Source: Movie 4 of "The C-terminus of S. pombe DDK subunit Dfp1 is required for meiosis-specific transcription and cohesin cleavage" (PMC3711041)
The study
The authors ask what the C-terminus of Dfp1, regulatory subunit of the DDK kinase (Hsk1/Cdc7), does in meiosis of Schizosaccharomyces pombe. They compare a truncation mutant, dfp1-r35, with wild type, with rec12Δ (no programmed double strand breaks), with rec8Δ (no meiotic cohesin Rec8) and with double mutants.

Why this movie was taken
It is one of six live-cell movies, one per genotype, following chromosome segregation and spore formation; this one should be rec8Δ. h− and h+ cells were mated, starved and imaged on an agarose pad. Yellow is LacI-GFP bound to a lacO array at lys1, near the centromere of chromosome I, carried by only one of the two homologues. GFP (maximum projection of nine z sections, 0.5 µm apart) is fused with transmitted light. Single panel; the printed clock runs from 0 to 4 h, over 25 frames. Scale bar 10 µm.

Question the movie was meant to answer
Where does the marked centromere region go as cells pass through meiosis, and what kind of asci form?

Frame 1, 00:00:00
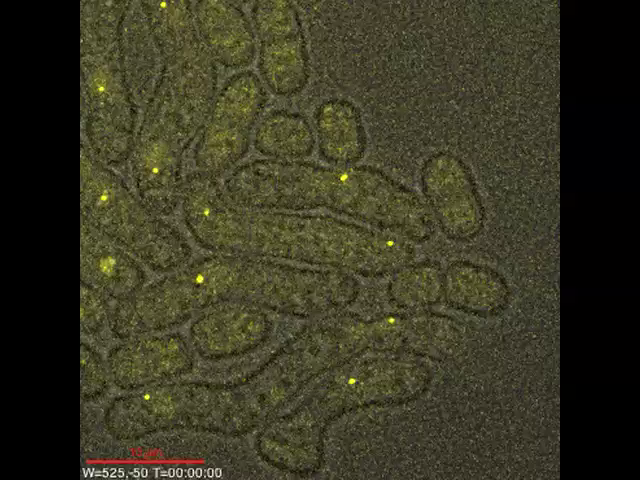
Fission yeast zygotes are being filmed: two starved haploid cells of opposite mating type fuse, their nuclei join, and the diploid nucleus goes straight into meiosis and makes spores inside the old cell wall. Only one homologue carries the lacO array, so LacI-GFP follows one pair of sister centromere regions. Normally, Rec8 cohesin holds sister centromeres together and helps them attach to the same pole, so both sisters travel together at meiosis I and part only at meiosis II, giving four haploid spores. Work elsewhere shows that without Rec8 sisters usually part at meiosis I (PMC10917647). If this is rec8Δ, which is not certain, the test is whether the focus splits one division too early.

The culture is at mixed stages. Several long or bent zygotes have a single compact focus, so their sisters are still too close to resolve or have moved together; one frame cannot date them. A long zygote in the middle has a focus near each end, about 16 µm apart, as if its sisters have already reached opposite poles. Its foci have almost no nuclear haze, and its LacI-GFP is spread nearly evenly. Faint haze beside foci in neighbours is probably unbound LacI-GFP in the nucleus. The lower long cell and its bent neighbour, separated by a wall, each have a focus. Short cells without a focus are probably unmated cells lacking the array. No clear spores have formed in any zygote.

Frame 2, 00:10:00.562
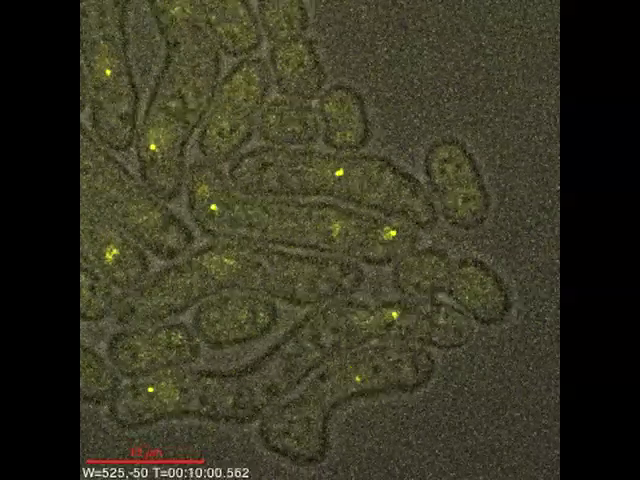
The middle zygote is probably just finishing meiosis II. Ten minutes ago it had a focus near each end and its LacI-GFP was spread almost evenly; now diffuse nuclear patches are appearing, including one without a focus close to the left focus and one several micrometres inward from the right, while the signal between them falls. In other work nuclear proteins leak out briefly at anaphase II, but not at meiosis I, and then return to the daughter nuclei (PMC4735346), so this looks like nuclei refilling after anaphase II. The simplest reading is four nuclei, two of them carrying the array. That would mean the sisters parted at meiosis I, as expected without Rec8, and each single chromatid then went whole into one meiosis II product. The patches are faint, so their separateness is not yet certain.

Most other tracked zygotes keep one focus, so their sisters remain unresolved or together. The zygote just below has lost its bright focus but keeps nuclear haze; the array has probably moved out of the imaged depth, since losing a chromosome would not erase it. No spore walls are visible.

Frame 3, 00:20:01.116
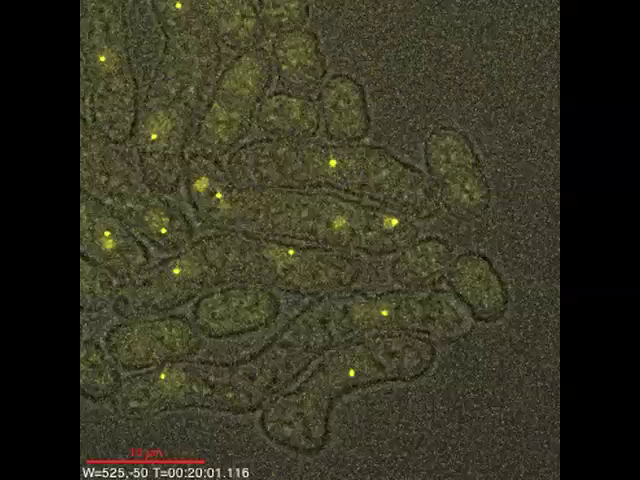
The zygote just below the middle one has probably gone through meiosis I, with its sisters parting. At 10 minutes it had one nuclear haze and no resolved focus; now two foci lie about 10 µm apart, each beside its own haze, as expected if one nucleus became two and each took one sister. Normal reductional division would leave both foci in one nucleus, so this fits loss of Rec8, though it cannot prove the genotype. Several foci elsewhere also reappeared, so a focal shift probably helped reveal these, and the exact moment of separation is uncertain.

The middle zygote strengthens the meiosis II reading: its two focus-free patches are now more compact and brighter, and each end holds one nucleus with a focus beside one without. LacI-GFP is probably still returning to small daughter nuclei after the brief leak that accompanies anaphase II; the nuclear envelope itself stays in place in this yeast. At the left, a focus now sits beside a compact patch, possibly a similar pair. Most other zygotes still show one focus, and no spore walls are visible.

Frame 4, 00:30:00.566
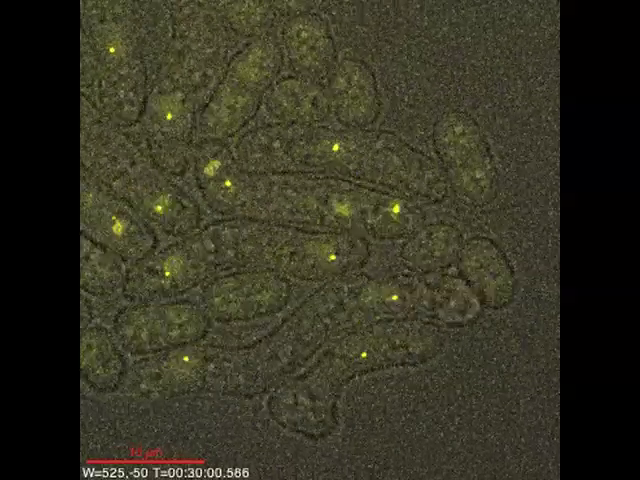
The zygote just below the middle one is carrying its two daughter nuclei further apart, which strengthens the reading that its sisters parted at meiosis I. Its foci have gone from about 10 to 14 µm apart, one moving toward each end of the cell, and each still sits at the edge of its own nuclear haze. That retained haze fits meiosis I better than anaphase II, when nuclear proteins normally leak out. A focal shift cannot produce that outward movement. The probable driver is late anaphase spindle elongation, although the spindle is unlabelled and nuclei repositioning after division would look similar.

The middle zygote holds its arrangement: each half keeps one focus and one focus-free LacI-GFP patch at nearly unchanged spacing. Stable positions suit nuclei that have finished dividing, probably before or during early spore wall assembly. In the two cells at the left, the haze is now tighter around or beside the focus, possibly small daughter nuclei. The other single foci have not resolved into two, and no definite spores are visible.

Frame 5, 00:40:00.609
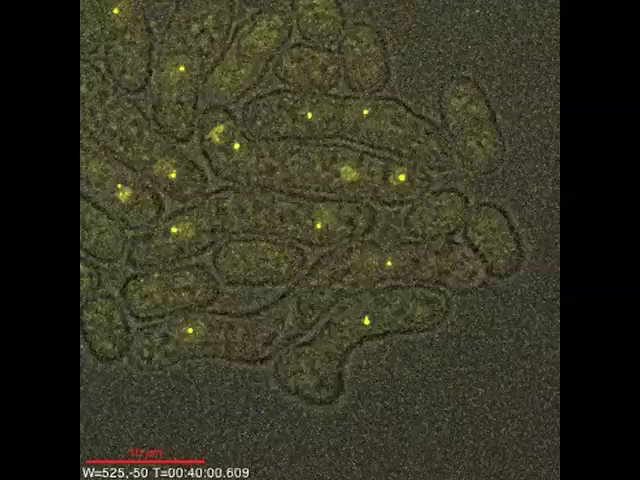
The zygote just above the middle one has now parted its sister centromeres. Its single focus has become two, about 5 µm apart along the cell, one on each side of where it was after allowing for drift of the field. A focal shift revealing a hidden focus would not displace both. LacI-GFP haze stretches along the gap between the two foci and drops beyond them, as if one nucleus is being pulled out with its proteins still inside. In other work that is how meiosis I looks, whereas at anaphase II nuclear proteins spread through the cell (PMC4735346), so this is probably a second case of sisters parting at meiosis I. The spindle is probably pulling them apart.

The zygote below the middle one has stopped elongating its division. Its foci have come back from about 14 to 12 µm, mainly because the right nucleus moved inward, as expected if the anaphase spindle has disassembled and the nuclei are settling before meiosis II.

The middle zygote's right focus now lies inside a compact haze, supporting four separate nuclei. Spore walls are still not evident.

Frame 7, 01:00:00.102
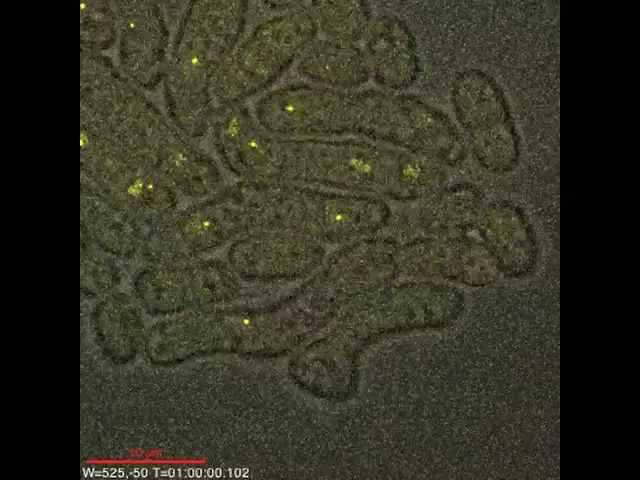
The zygote just above the middle one has completed a spindle-driven division. Its sister foci went from about 5 to 12 µm apart in the first ten minutes, then stopped. One nucleus now keeps its focus, while the other end shows only LacI-GFP haze. Haze stays concentrated at the two ends, so the nuclei kept their proteins through the parting. The quick stretch then plateau fits anaphase spindle elongation followed by disassembly, and resembles the zygote below the middle, supporting a second case of sisters parting at meiosis I. If so, meiosis II should later split each nucleus.

The missing focus has probably left the imaged depth, because foci also disappeared from the middle zygote's right end and from two cells below. These are not chromosome losses.

The zygote below the middle has held its nuclei about 11–12 µm apart, consistent with a pause between divisions. The middle zygote keeps its four LacI-GFP patches, now more granular, perhaps as the nuclei mature. In the long lower cell, the single focus moved about 3 µm toward the cell middle, either nuclear movement or an early division step. No spore walls are evident.

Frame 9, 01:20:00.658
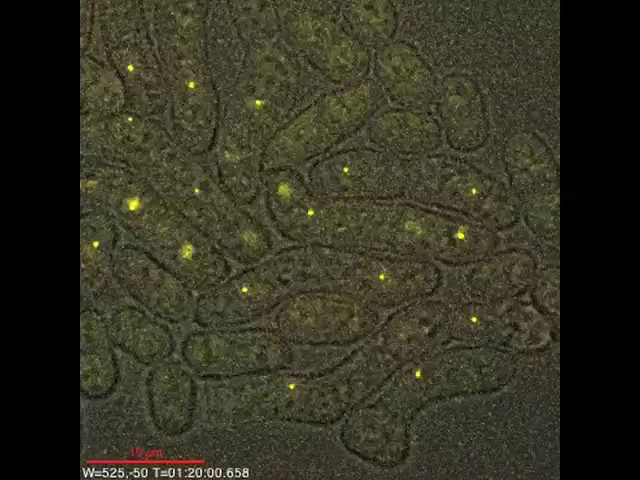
The recently divided zygotes hold their sister centromeres well apart, with no sign yet of another division. Just above the middle cell, the missing focus has returned within the end that showed only haze, about 11 µm from its sister. This confirms that both sisters persist at opposite ends, and that the loss was focal. In the zygote below, the sisters remain 11–12 µm apart. If these cells have finished meiosis I, each nucleus probably has only one marked chromatid, so meiosis II should add a focus-free nucleus rather than split the focus. None is distinct yet.

In a zygote at the left a division may just have occurred. At 40 minutes, one nucleus near its end held both focus and haze; now a focus lies about 6 µm from a compact, focus-free haze near that end. This is what meiosis II would give a nucleus with a single marked chromatid, though a focus entering from another depth could mimic it.

The middle zygote again shows two nuclei with foci and two without, their spacing little changed. This suits completed meiosis, perhaps with spore walls still too immature to see. The long lower cell's focus has not moved further, so division is not supported there. No clear spores are visible.

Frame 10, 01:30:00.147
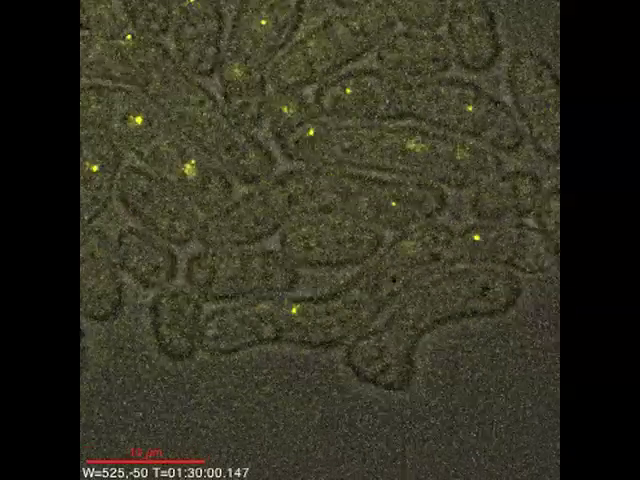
No new division is visible over these ten minutes: the zygotes are mostly holding their nuclei where they were. The whole field has shifted and the focal depth has changed, so a focus that vanishes, or a haze that dims, says nothing about segregation here. Just above the middle zygote, the sister centromeres remain about 10–11 µm apart, which extends the plateau after anaphase and gives no sign of meiosis II. In the zygote below, one sister has moved about 1 µm toward its cell end, small enough to be nuclear drift, while the other is out of view.

The middle zygote keeps its four LacI-GFP positions, although the right-end nucleus now shows haze without its focus, probably for focal reasons. At the left, a bright nuclear haze again has a small focus at its edge, as it did between 20 and 60 minutes but not at 80 minutes. The spot has shifted around the haze and is weaker than the other foci, so whether it is that nucleus's own array, a neighbour's or a clump of LacI-GFP is unclear. No clear spores are visible.

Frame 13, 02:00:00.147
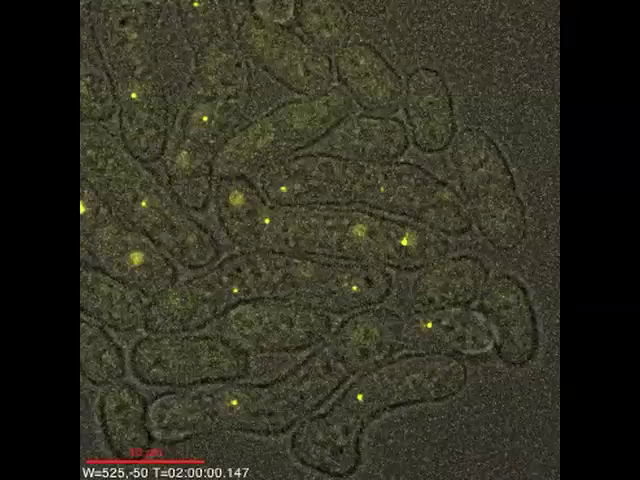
The zygote just above the middle one has probably begun or finished meiosis II in its right-hand nucleus. That nucleus had one focus; now, relative to the neighbouring cells, a fainter focus lies about 3 µm closer to the cell middle and a new focus-free LacI-GFP haze lies a similar distance toward the cell end. This is the product expected if the nucleus held one marked chromatid after early sister separation: it goes whole to one side. Both were out of focus for much of the interval, so the timing is unknown.

The zygote below the middle may have done the same: its foci remain about 10 µm apart, with faint haze inward of the right one and possibly beyond the left. In both neighbours the haze around the foci has largely gone since 80 minutes while the middle zygote keeps its own, which would fit LacI-GFP having leaked out at anaphase II.

In the middle zygote, sharper focus shows four separate nuclei, two with foci and two rounded and focus-free, strongly supporting completed meiosis. It still shows no clear spore walls. At the left, the small focus beside a bright nuclear haze is gone, so that nucleus probably lacks the array.

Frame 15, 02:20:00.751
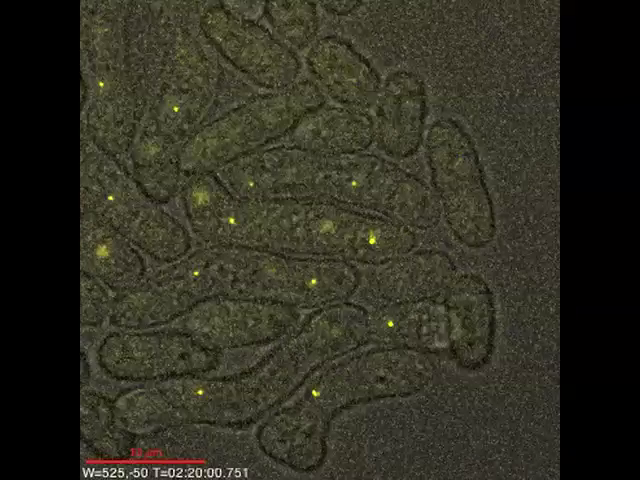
The zygotes mostly held their nuclei in place over these twenty minutes, with no new long-range separation of sister centromeres. Just above the middle zygote, the right focus is brighter but keeps its inward position, about 8.5 µm from its sister, so that move was real. The focus-free haze beyond it is now barely visible, so meiosis II there is still only probable. In the zygote below the middle, the sisters stay about 10 µm apart and the haze persists about 3.5 µm inward of the right focus. That strengthens the case for a focus-free nucleus, though a fourth is not clear.

The middle zygote keeps its four nuclei, two with foci, as expected after both divisions have ended. In the bent lower zygote the focus looks slightly elongated, perhaps sisters loosening, but it was out of view in between and needs confirmation. Clear spore walls are still missing, which is not necessarily a delay so soon after meiosis II.

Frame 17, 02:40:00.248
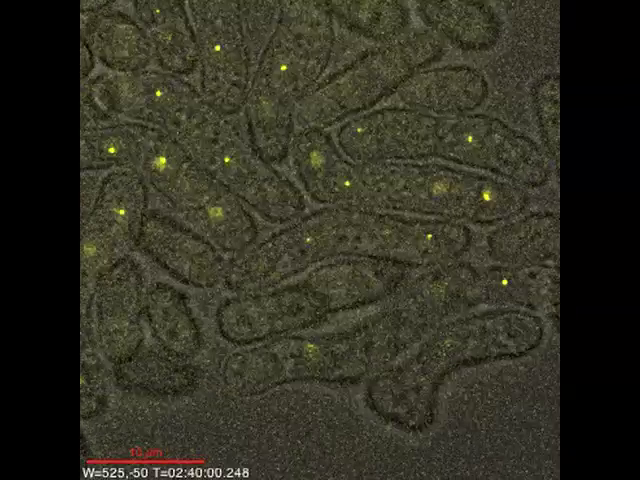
The zygotes carry out no clear new division in these twenty minutes; those past their divisions mostly keep their nuclei in place while the field drifts. The middle zygote still has two nuclei with foci and two without, at almost the same spacing, so its post-meiotic arrangement has been stable for over two hours. It lacks visible spore walls, but transmitted light may miss immature ones.

In the zygotes just above and below, sisters remain about 9.5 and 10 µm apart. The lower one's faint inward haze persists, modestly supporting a focus-free meiosis II product.

In the bent lower zygote, no second focus emerged: the single focus dimmed and now only nuclear haze remains, so the earlier hint of loosening sisters is unsupported. Its long neighbour did the same, suggesting focal loss in both.

At the left, drift brings in a focus-bearing nucleus about 6 µm from the focus-free one, possibly in the same zygote; this pair alone cannot distinguish early from normal sister separation.

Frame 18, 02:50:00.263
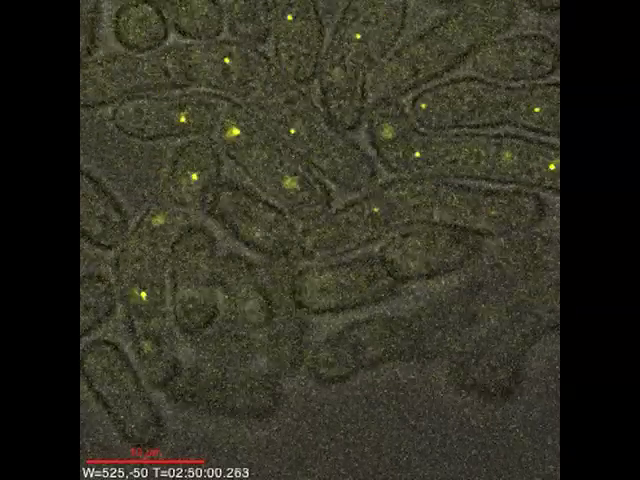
The zygotes carry out no new division in these ten minutes. The whole pad has drifted about 6–7 µm, and after allowing for that the nuclei keep their places. The middle zygote still holds two nuclei with foci and two without, the foci about 11.5 µm apart, and the sisters in the zygote just above remain about 9.5–10 µm apart. Such stability suggests that spindles are no longer moving these nuclei. In the zygote below, the right focus dims and the inward haze is lost together, probably from defocus, so its focus-free nucleus stays unproven.

Drift brings a more informative group into view at the left: focus-bearing and focus-free nuclei alternate along about 16 µm. If they share one bent zygote, which the outlines do not settle, this would be another four-nucleus product with separated sisters. Nearby, a sharply outlined round body about 3.5 µm across is spore-sized, but it lacks LacI-GFP signal and may be a rounded cell end. No definite spores are visible.

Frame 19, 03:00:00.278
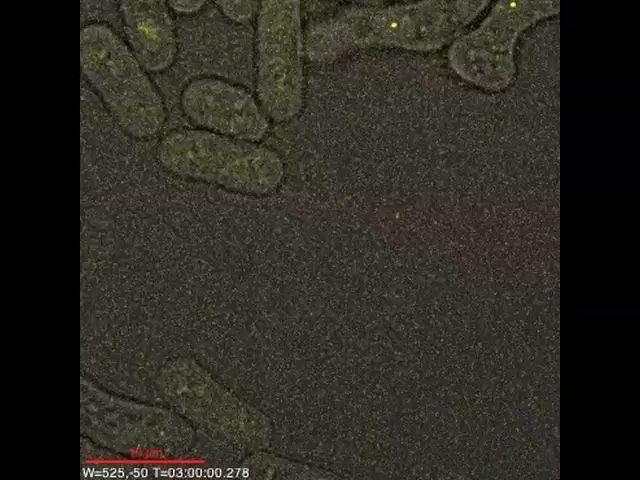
No segregation can be followed in the middle zygotes over this interval, because the pad has slipped about 27 µm and taken them out of view; their stable four-nucleus arrangement is simply unobserved now. The link to the earlier field is the end of the left-hand zygote: its lowest nucleus, LacI-GFP haze without a focus, lies in the same place beside the same rod-shaped neighbour. Sharper focus shows this nucleus inside a smooth, rounded cell end with no wall crossing the visible part, which fits its being the last nucleus in that row, although the rest of the zygote is out of view. No spore wall surrounds it, so the absence of spores here is probably not just blur.

The long lower cell and its bent neighbour, recognisable by their outlines, now sit at the edge of the field. Each shows its focus again, after only haze at 2 h 40 min, so those losses were focal. A single focus cannot date their meiosis. The plump, focus-free cells are probably unmated.

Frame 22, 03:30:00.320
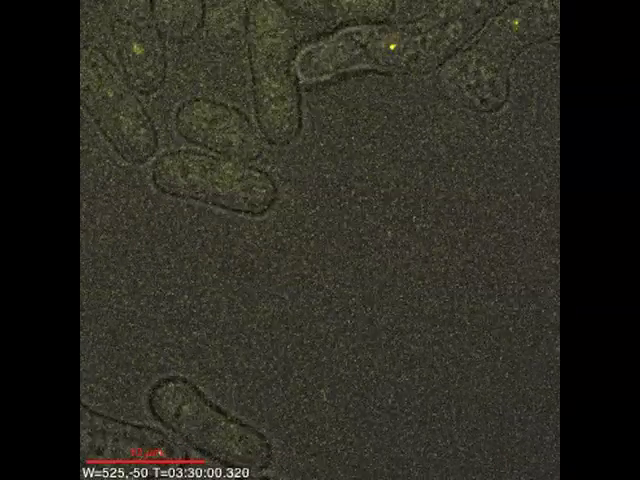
The zygotes show no new division over this half hour. After allowing for a few micrometres of drift, the focus in the long lower cell stays within about 0.5 µm of its earlier place. The focus in its bent neighbour moves by less than 1 µm, and its dimming is probably a focal effect. Neither splits, so no spindle is visibly pulling these sister centromeres apart, but both cells run out of view, and a sister at the hidden end would be missed.

The last nucleus of the left-hand zygote keeps its distance from the cell end, about 3.5 µm, while its LacI-GFP haze looks tighter. That could be nuclear compaction, but sharper focus is as likely, and it does not show a definite array focus.

The long cell's end is now sharply outlined and no spore walls appear inside. The broad, shifting haze in the plump cells is not evidence of segregation.

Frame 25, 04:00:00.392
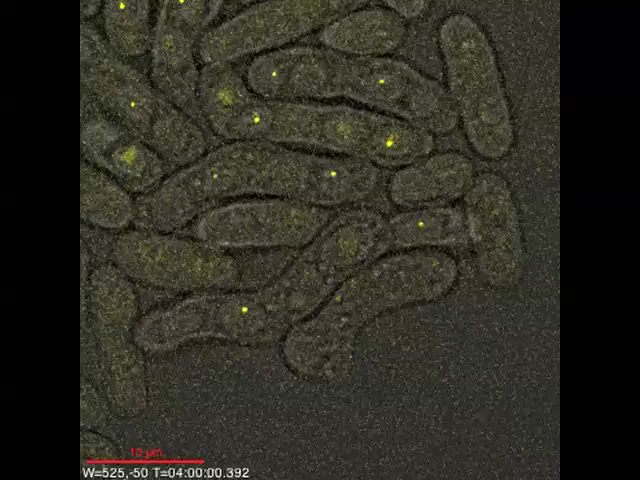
Several zygotes now appear to be enclosing their nuclei in young spores. Since the pad slipped back, by about 26 µm, rounded outlines roughly 2.5–4 µm across show in cells that lacked them at 2 h 50 min. They are wider than the LacI-GFP haze inside, so sharper focus on nuclei alone is a less likely explanation. In the middle zygote they surround at least three of the four nuclei, the array-bearing right-hand one most clearly.

The zygote just above shows about four such bodies in a row: two contain a focus and two do not, alternating, and a focus-free one fills the cell end where a focus-free haze had appeared at 2 h. That makes completed meiosis II likely there. Its sisters end about 9 µm apart, those of the middle one about 11.5 µm and those of the zygote below about 10 µm, with no convincing set of four bodies below.

Sisters in separate halves, each beside a focus-free partner, fit parting at meiosis I as expected without Rec8, but cannot prove the genotype. In the long lower cell, a focus-free nucleus about 10 µm from the focus also sits in a rounded outline. No refractile ascus forms within 4 h.

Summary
In zygotic meiosis, one diploid nucleus divides twice without an intervening S phase, and Rec8 cohesin normally keeps sister centromeres together through meiosis I. Here, LacI-GFP marks one sister pair. The middle zygote began with foci 16 µm apart and almost no nuclear haze; haze returned over 20 min to four nuclei, alternately lacking and carrying a focus, as if it was just leaving anaphase II, when nuclear proteins briefly leak out (PMC4735346). That order persisted to 4 h. The first parting of sisters was caught in its neighbours. Below, two foci and two nuclear hazes were apparent by 20 min, and the foci spread from 10 to 14 µm by 30 min, probably by spindle elongation. Above, one focus became two, 5 µm apart at 40 min and 12 µm at 50 min. Haze stayed with the nuclei in both, as in meiosis I. Both pairs then stayed apart, ending at 9–10 µm. Meiosis II probably followed in the zygote above between 90 and 120 min. Rounded, spore-sized outlines appear in several zygotes after 3 h 30 min, yet no mature spores are clear.

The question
The movie answers this partly. In the best three zygotes, sister centromeres end in different halves of the cell. In the neighbours (10–30 and 30–60 min), the parting looks like the first division, because each started with one nuclear haze and kept its haze. The alternating order of nuclei with and without a focus, in the middle zygote (20 min onward) and probably in the one above (4 h), fits parting at meiosis I. In a zygote of the companion movie that is most likely wild type, the two focus-bearing products instead lie next to each other, with the two focus-free ones in the other half. Nuclei passing each other at meiosis II could mimic the alternation. This suits rec8Δ but cannot establish the genotype. Ascus type is only suggested: four products are plausible in two zygotes, but spore number and viability cannot be read.

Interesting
1. The zygote above probably does not stall after one division. Its sisters part at 40–50 min and its next rearrangement falls between 90 and 120 min, a gap of about 40–80 min, compared with about 53 min in wild type (PMC8061692). The zygote below never shows four convincing nuclei, so a stall there is possible. Moderate confidence above, low below; count nuclei and spindle poles with nuclear-envelope and Sid4 markers.

2. Spore outlines appear more than three hours after four nuclei in the middle zygote, but this need not be a defect of the genotype. The probable wild-type zygote also lacks refractile spores two hours after its four nuclei appear, so slow sporulation on the pad, or light stress, is a simpler explanation. Low confidence in any difference; image Psy1 membranes in both strains at reduced exposure.

3. Separated centromeres draw closer after division: about 14 to 10 µm below and 16 to 11.5 µm in the middle. In the zygote above, 12 becomes 9 µm, but much of this comes as a step when its right focus moves inward, probably at meiosis II. The probable wild-type pair also goes from about 8 to 3.5 µm after meiosis II, so settling may be a normal consequence of spindle disassembly and spore packaging, though tilt could contribute. Moderate confidence in the trend; track nuclei, microtubules and cell length in three dimensions, then depolymerise microtubules after anaphase.

